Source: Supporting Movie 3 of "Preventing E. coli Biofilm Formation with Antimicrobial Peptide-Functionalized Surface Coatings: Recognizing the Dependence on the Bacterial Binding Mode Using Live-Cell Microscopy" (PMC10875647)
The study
The authors combine label-free live-cell microscopy, microfluidics and automated image analysis to follow growth, shape and movements of single surface-bound E. coli, with a small antimicrobial peptide (AMP) either dissolved in the medium or covalently grafted to the surface.

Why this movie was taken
It is an example of one wild-type E. coli (K12 MG1655) bound to the glass floor of a flow channel coated with the grafted AMP AMC-25-04, at the early (30 min) time point; other movies show a mannose-coated control surface, a late time point and a mutant without type-1 fimbriae. Single-panel brightfield, 63x water-immersion objective, 37 °C, LB medium flowing (100 µL/min; about 30 µm/s at 1 µm from the surface). No fluorescent marker is imaged. Footage was acquired at 2 frames per second, and the movie is stated to run at 25 times real speed; 121 frames would be about 1 min if no frames were dropped. No scale bar or clock; flow direction is not marked in the frames.

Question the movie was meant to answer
How, if at all, does a bacterium attached to the AMP-coated surface move around its position and long axis under flow, and do all parts of the cell move equally?

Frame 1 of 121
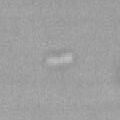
A single E. coli rod is held on peptide-coated glass while LB flows past, so its adhesive contacts must resist both drag and thermal jostling. Its cytoplasm, wall and two membranes form a stiff body that should swing or rock largely as one piece. Type-1 fimbriae, thin flexible rods about a micrometre long, project from many wild-type K12 cells. Their tip adhesin FimH binds mannose specifically, but on this mannose-free coating any fimbrial attachment would have to be non-specific. The grafted AMP, probably cationic like most such peptides, may also attract the anionic lipopolysaccharide of the outer membrane directly. Where these contacts sit sets the freedom of the cell: one tethered pole would let the other sweep, whereas contacts along the body would restrain both.

At the start, the bacterium lies roughly parallel to the surface, since its whole elongated profile is visible and both poles show similar contrast, which here comes from refractive index. The cell looks intact at this resolution, but compression blurs its outline too much to judge a division septum or membrane damage. Fimbriae and flagella are too thin to see, and one still image cannot reveal which part is anchored; the relative motion of the two poles will have to show that.

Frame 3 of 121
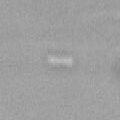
The bacterium pivots on its attachment within about a second, rather than sliding or letting go. One pole swings sideways by nearly half the cell's width, carrying the long axis through level to a slight opposite tilt, while the other pole moves less and the opposite way. The visible length stays about the same, so the swing is mainly in the plane of the glass rather than one end lifting into the flow. Opposite movements put the effective pivot somewhere along the body, perhaps a little toward the quieter pole, though compression blocks distort the outline and one swing cannot fix it.

Growth is far too slow to turn a cell in a second. Brownian motion, drag on the freer end, or both probably push the rod against a compliant link, such as bending fimbriae or a small patch of peptide contact. A freely suspended rod this size would typically rotate by tens of degrees in a second, so a turn of roughly ten to fifteen fits restrained motion. If the link is elastic, the pole should swing back.

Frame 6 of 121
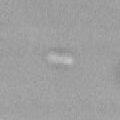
The bacterium keeps turning the same way on its anchor, but its other pole now does the moving. Over about 1.5 s, if no frames were dropped, its axis goes from a slight tilt to roughly ten degrees. The pole that led the first swing stays almost where it was, while the opposite pole moves sideways by about a third of the cell's width. The cell stays in place, so its adhesive link holds against the flow. Because the two poles have taken turns, the hinge cannot sit at either tip; a pivot along the body, or several weak links sharing the load, fits better.

The moving pole also looks fainter and more diffuse by the end. It may have lifted slightly out of focus, as a pole with few peptide contacts could, or moved during the exposure; compression could also produce this in a single frame, so lifting remains a guess. The axis has turned one way so far, which thermal kicks or a steady push could both do; a swing back would favour kicks against a compliant tether.

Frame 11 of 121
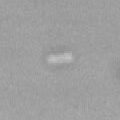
The bacterium's attachment lets its long axis swing through level to a tilt of opposite sign, roughly fifteen to twenty degrees in all over about 2.5 s, without letting go. More than half of the tilt relaxes within half a second, and the axis stays close to level for about two seconds. Then the pole that led the first swing moves sideways by about a third of the cell's width in the last half second, while the other pole shifts much less and the opposite way.

Each pole has now been the larger mover at some moment, so contacts probably lie somewhere along the body, or several weak links share the load. Tilts on both sides of level suit thermal jostling in a soft restraint better than steady drag alone, which would favour one direction. The faint pole regained its contrast within half a second, so any lifting was brief. Compression probably exaggerates the bend at the moving pole, but both poles shift in the sense expected for a real turn.

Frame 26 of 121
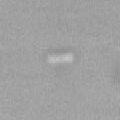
The bacterium's anchor holds the new tilt for about another second, then confines the cell to a narrow range of angles. The tilt stays near seven to nine degrees before easing to a few degrees within half a second, so the last swing was a real turn of the body rather than only compression at one pole. For the next 6 s the axis wavers between level and about seven degrees, always leaning the same way, and the cell neither slides away nor turns round. Both poles also drift together by about a fifth of the cell's width toward one flank, which an anchor that yields sideways as well as in rotation would allow.

A free rod this size would probably wander through a large angle in this time, so something restores its orientation. Several contacts along the body could do this by acting as a soft spring. Alternatively, flow could align a cell tethered near one pole, like a weathervane, while thermal kicks rock it either side. The quiet spell need not mean new bonds have formed; renewed wide swings would argue against lasting tightening.

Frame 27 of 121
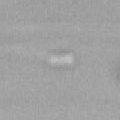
The bacterium swings back toward level by about four degrees in this half second, still held at the same place. One pole does nearly all of the moving, by roughly a fifth of the cell's width, while the other stays almost still. The effective hinge for this small turn therefore lies toward the quieter pole.

Thermal kicks on a compliant link, whether bending fimbriae or several weak peptide–envelope contacts, would produce a turn of this size. The cell shows no release or renewed wide swing. This cannot separate contacts along the body from flow aligning a cell tethered near one pole.

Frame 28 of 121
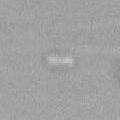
The bacterium continues the turn it began half a second ago and passes through level to a slight opposite tilt. The same pole moves again, by about a fifth to a quarter of the cell's width, while the other stays nearly still, so over the past second the axis has turned by roughly eight degrees about a hinge toward the quieter pole. The anchor holds, with no slide or release.

The body looks slimmer and the dark fringe along one flank fades, but the cell itself has almost certainly not narrowed. Its turgor-stretched wall sets its width, and a fall of about a fifth in half a second with no loss of length would be hard to explain, even by sudden osmotic loss of water. Compression probably redrew the flank, although a slight change in the whole rod's height above the glass could also alter the fringe.

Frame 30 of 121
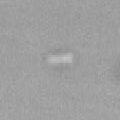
The bacterium rocks back across level, turning by about eight degrees while held at the same place. The axis hardly changes for the first half second, then one pole moves sideways by a quarter of the cell's width and the other shifts the opposite way by a smaller amount. That leaves a tilt of about five degrees in the new sense, and the dark fringe strengthens along the flank the mobile pole moves toward. Compression has squared off the body and fixed one edge, so the exact pivot remains uncertain.

A reversal like this, undoing the turn of the previous second, is what thermal kicks on a soft tether would produce. The body now looks broader than before its apparent slimming. The wall could not shrink and re-expand that fast without the length changing, so this supports an optical or compression cause. The cell neither slides nor lets go, so the swing need not mean that the anchor has loosened.

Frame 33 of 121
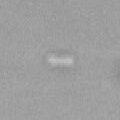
The bacterium rocks back the other way on its soft anchor, and one pole again does most of the moving. For about a second it keeps most of the tilt of the last note, which supports that swing as real. In the final half second the mobile pole swings sideways by roughly a third of the cell's width, while the other nearly holds, turning the axis by about seven degrees through level to a slight opposite tilt. Fresh dark fringe along the flank facing the movement also suggests true displacement.

A pivot at mid-body would send the poles equally far in opposite directions, so in this swing the effective hinge lies toward the quieter pole. Contacts clustered there, probably peptide–envelope bonds or fimbriae, could explain that, although several unequal links would do the same. The apparent kink near the quieter pole is probably compression, since the stiff wall would not bend so sharply. The reversal, without release or sliding, suits thermal kicks against a compliant tether.

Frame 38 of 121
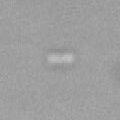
The bacterium swings out to about ten degrees and returns past level while staying attached, and the same pole again does most of the moving. From a slight tilt, that pole moves farther sideways within half a second. The tilt then persists for roughly a second while easing to about six degrees, and in the last half second the axis turns back by about eight degrees to just past level. The mobile pole covers half a cell width or more over its excursion and return. The opposite pole moves by about a quarter of a width, mostly as a slow drift toward one flank.

This repeat strengthens the case for an effective hinge toward the quieter pole, probably where peptide–envelope contacts or fimbriae hold the cell most tightly, though that hold itself gives a little. The earlier narrowing of its angles therefore did not reflect lasting tightening of the anchor.

The return suits a thermal kick followed by recoil of a compliant link, but flow realigning the freer end would look similar. Half-second sampling cannot resolve the relaxation.

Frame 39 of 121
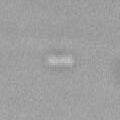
The bacterium stays attached and close to level, but its whole body shifts sideways by about a quarter of its width in this half second. The bright core moves the same way at both poles, with at most a trace of tilt, and the dark fringe strengthens along the flank facing the shift. Compression redraws the flanks and makes the size approximate.

This is more sideways jiggle than pivot. The quieter pole is therefore restrained rather than fixed, as it would be if its contacts were compliant, perhaps bending fimbriae or loosely held peptide–envelope bonds. A rigid hinge there would allow rotation only. One step this small neither overturns the hinge suggested by the earlier swings nor shows that any bond has broken.

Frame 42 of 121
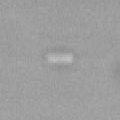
The bacterium drifts back sideways over about 1.5 s, undoing the shift of the last note while staying attached. Within the first half second it tilts by about five degrees, its poles moving opposite ways, and it is level again half a second later. By the end both poles sit over toward the other flank by about a quarter of the cell's width, and the stronger dark fringe has switched to that flank. This reversal supports a real displacement, although compression still pins part of the outline.

A rigid hinge at one end would not let both poles shift the same way, so the link probably gives sideways as well as in rotation. Bending fimbriae or several weak peptide–envelope contacts could do this, with thermal kicks moving the rod and the contacts pulling it back. The quieter pole is then better seen as more tightly restrained than as a fixed pivot. The cell shows no net slide or release, so the movement does not require any bond to have broken.

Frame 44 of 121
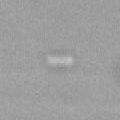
The bacterium probably jiggles sideways again on its compliant attachment, reversing the small drift of the last note within about a second. Both poles appear to shift toward the opposite flank, by roughly a fifth of the cell's width. One pole goes slightly further, leaving at most a few degrees of tilt. The trailing flank recedes in two successive steps and the dark fringe strengthens beside the leading pole, which favours real movement, but compression holds much of the leading edge in place and makes the rod look thinner than its wall would allow.

A third small sideways shift, this time reversing the last, suits a rod held near one position by soft links, whether bending fimbriae or several weak peptide–envelope contacts, and jostled by thermal kicks. Steady drag alone would not keep reversing direction. The cell's length and overall position hold, so there is no sign of a pole lifting away or of release. The shift is too close to the compression flicker to place the anchor.

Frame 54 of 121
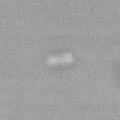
The bacterium resumes rocking, and its freer pole swings both ways without loosening the cell from the peptide-coated glass. Over the first 1.5 s that pole moves sideways through level, then it returns past level by 2.5 s. By about 4 s it has swung back across by nearly half a cell width, turning the axis by about thirteen degrees. The cell is still tilted by several degrees a second later.

During the last large swing the quieter pole shifts about half as far, and the opposite way. That places the effective pivot between mid-body and the quieter pole rather than at its tip, though compression steps the outline and makes the rod look bent. A contact patch there, or several unequal peptide–envelope bonds or fimbriae, would let the longer arm sweep further. Repeated reversals suit thermal kicks on a compliant link, with drag perhaps helping to realign the cell. The remaining tilt does not show that a bond has rearranged.

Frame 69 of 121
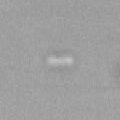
The bacterium's freer pole makes another full excursion while the adhesive link keeps the cell in place. The tilt from the last note is gone within about 1.5 s, so it reflected no lasting rearrangement of bonds. That pole then swings out again to the same side, reaching roughly ten degrees by 3.5 s, and the axis eases back through smaller tilts to level over about 4 s. The other pole stays within a small fraction of the cell's width, again placing the effective hinge toward it.

The slow return is informative. For a rod this size confined to such small angles, I would expect a simple elastic tether to relax in about a tenth of a second. Weak peptide–envelope or fimbrial contacts that form and break near the freer pole could add friction and hold intermediate tilts. Alternatively, separate thermal kicks between the sampled moments could look like one slow return, and compression steps the angles.

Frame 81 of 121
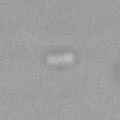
The bacterium's freer pole swings out twice, and the second time the cell stays tilted rather than returning to level. About 2 s into the interval it tilts by several degrees and is back near level half a second later. In the next half second it jumps out again to about nine degrees. It then wavers between roughly three and nine degrees for another 3 s without recrossing level. The other pole stays within about a quarter of the cell's width, so the effective hinge still lies toward it, and the cell neither slides nor lets go.

A single thermal kick against a simple elastic tether should relax far faster than this. The stay could reflect friction or a temporary second hold, such as a weak peptide–envelope contact or a fimbria catching near the freer pole. However, the angle dips well toward level midway, so this is not a firm lock, and a run of chance kicks could hold the tilt for as long. An earlier tilt faded within seconds, so this one need not mark lasting rearrangement of bonds; return to level would show it is reversible.

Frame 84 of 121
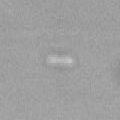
The bacterium's freer pole lets go of its tilted pose and swings back through level within half a second, showing that the long tilt was reversible. The tilt first grows over another second, to about eleven degrees. That pole then crosses by roughly half the cell's width, turning the axis by about fifteen degrees to a slight opposite tilt, the largest half-second turn so far. The more restrained pole shifts far less, apparently the other way, so the effective pivot again seems to lie between it and mid-body.

The abrupt return would fit the breaking of a temporary second hold, perhaps a weak peptide–envelope contact or a caught fimbria, better than steady friction, which would slow it. A strong thermal kick or a brief flow change could look the same, and the wavering before it was not that of a firm lock. Inertia is negligible at this scale, so the rod cannot coast past level; thermal motion or a rest angle slightly off level must explain the crossing. The main attachment still holds.

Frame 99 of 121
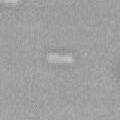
The bacterium's freer pole keeps rocking both ways. It comes back almost to level for about a second, then swings farther in the direction of its release, to about eight degrees, and drifts back through level to an opposite tilt of about five degrees by 3.5 s. At 5.5 s it recrosses level in a single half-second turn of about nine degrees, and the cell then keeps a remarkably steady tilt of about five degrees for 2 s. A brief second contact could hold it so steadily, now with the tilt in the other sense, but chance could also do it. Through most of these swings the other pole moves much less, again placing the effective hinge toward it.

In the last second both poles shift toward the same flank by about a quarter to a third of the cell's width, the more restrained pole at least as far, with the tilt unchanged. A compliant anchor, perhaps bending fimbriae or several weak peptide–envelope bonds, could allow this; a rigid hinge could not. The body's apparent widening and fading is probably compression or blur, since its wall cannot expand so fast. The shift might begin a loosening of that pole's contacts, but only its persistence would support that. Meanwhile a second cell appears at a corner of the field, several cell lengths away.

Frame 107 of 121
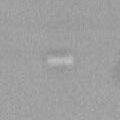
The bacterium's more restrained pole returns to place within about a second, so the shift in the last note was not the start of lasting loosening. Meanwhile its freer pole swings through level to an opposite tilt of six to seven degrees, keeps it nearly constant for about 2 s, and then lets the axis drop close to level within half a second. The main attachment thus still behaves as a soft, off-centre hinge. So steady a hold, after a similar one on the other side, would fit a brief extra contact, perhaps peptide–envelope or fimbrial, but it is too short to prove one.

The second cell, first glimpsed at the corner, moves along the edge of the field. It then lingers nearly two cell lengths away for about 1.5 s, its near pole barely moving while its axis turns, and is gone half a second later. A cell carried at 30 µm/s would probably leave sooner, so brief surface contact, much slower flow very near the glass or upstream swimming could explain its stay. Its visit coincides with the anchored cell's steady tilt, so it may have altered the local flow, but similar tilts occurred without it.

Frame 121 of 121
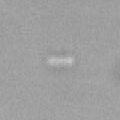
The bacterium's freer pole makes one more both-ways excursion on the same soft, off-centre hinge. It tilts the axis by about five degrees for a moment and comes back near level. At 3 s it swings across by nearly half a cell width in half a second, leaving an opposite tilt of about eight degrees. That tilt eases to near level over the next 3.5 s, again slower than I would expect from a simple elastic tether. Brief peptide–envelope or fimbrial contacts that form and break could add friction, but successive thermal kicks between samples would look similar. In other bacteria stuck to glass, confined wobbling also stays correlated for tenths of a second to seconds, which its authors attribute to tethers detaching and re-attaching [PMC5491521]. The other pole moves about half as much.

Over the whole minute, the cell does not detach, and it ends displaced sideways by only about a fifth of its width, so its main hold outlasts drag and repeated swings while leaving one pole freer. Any change in its length is at most a few per cent, which is all that a healthy cell would add in a minute, so this says nothing firm about peptide damage. Whether peptide or fimbriae make the hinge needs the control surface and fimbria-less mutant.

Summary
A single E. coli rod stays attached to peptide-coated glass under flow and rocks on a soft, off-centre hinge. Times assume 2 frames per second with none dropped. In the first 5 s its long axis swings through about 20° in total, and the two poles move about equally. From 6.5 to 12.5 s it wavers between level and about seven degrees on one side. From 13 s it rocks both ways again, and one pole becomes clearly the larger mover. From about 37 s the cell stays tilted for about 4 s, though wavering, then turns about 15° back through level within half a second, near 41.5 s. Rocking both ways continues to 60 s, with two steady tilts of about 2 s each (47–49 s and 50–52 s).

Thermal kicks probably drive the swings, with flow drag or flagella possibly contributing. Compliant contacts, either peptide–envelope bonds or fimbriae held non-specifically, probably restore the cell. These contacts are not visible. The cell does not release, and it ends displaced by only about a fifth of its width. One minute is too short to judge growth or peptide damage.

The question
This movie answers the question partly. The cell keeps its position but its long axis rocks repeatedly, staying within about eleven degrees of level (standard deviation about 5°). Its parts do not move equally. After the first 5 s one pole's sideways movement is nearly twice that of the other, with single swings of up to about half a cell width. The steadiest point lies roughly a third of the way from mid-body to the quieter pole. Frames 33, 38, 54, 69, 84 and 121, each judged with the frames just before it, show this best. Frames 3–6 are an exception, because the other pole moves more there. In frames 38–44 and 97–99 both poles also shift sideways together by about a quarter of a width, so the anchor gives sideways as well as in rotation. Compression blocks distort the outline, so amplitudes and hinge position are approximate. Spin around the long axis cannot be seen. Cells in three companion movies also move one pole more than the other, so inequality alone does not reveal what the peptide or fimbriae contribute.

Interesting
First, the tilt has a memory. It is still partly correlated after 1 s and the correlation is lost by about 2.5 s, far longer than I would expect for a simple elastic tether. Contacts that form and break could add this friction; in other bacteria on glass, slow confined motion has been attributed to tethers that detach and re-attach [PMC5491521]. The 4 s tilt (frames 75–83) is no longer than chance fluctuations with the same memory would give, but its release is the largest half-second turn in the movie. The two steady tilts (frames 95–99 and 101–105) are better candidates for brief holds. Confidence in any single hold is low. Fast, uncompressed imaging of many cells could measure dwell times, with and without fimbriae and at different salt concentrations.

Second, the shared sideways shifts reverse within a second or two. Confidence that they are real is moderate, since they exceed the wobble measured at the quieter poles of companion cells. Subpixel tracking of both poles in raw data, beside a fixed bead, would test it. A mutant with paralysed flagella would show whether motors add to the motion.

Third, a second rod enters at a corner (frames 98–99), lingers nearly two cell lengths away (frames 102–105) and is gone by frame 106. Its stay coincides with one of the steady tilts, perhaps by chance. Brief surface contact, slow near-wall flow or upstream swimming could explain it. Wider-field tracking of motile and non-motile cells, with tracer beads, would separate these.

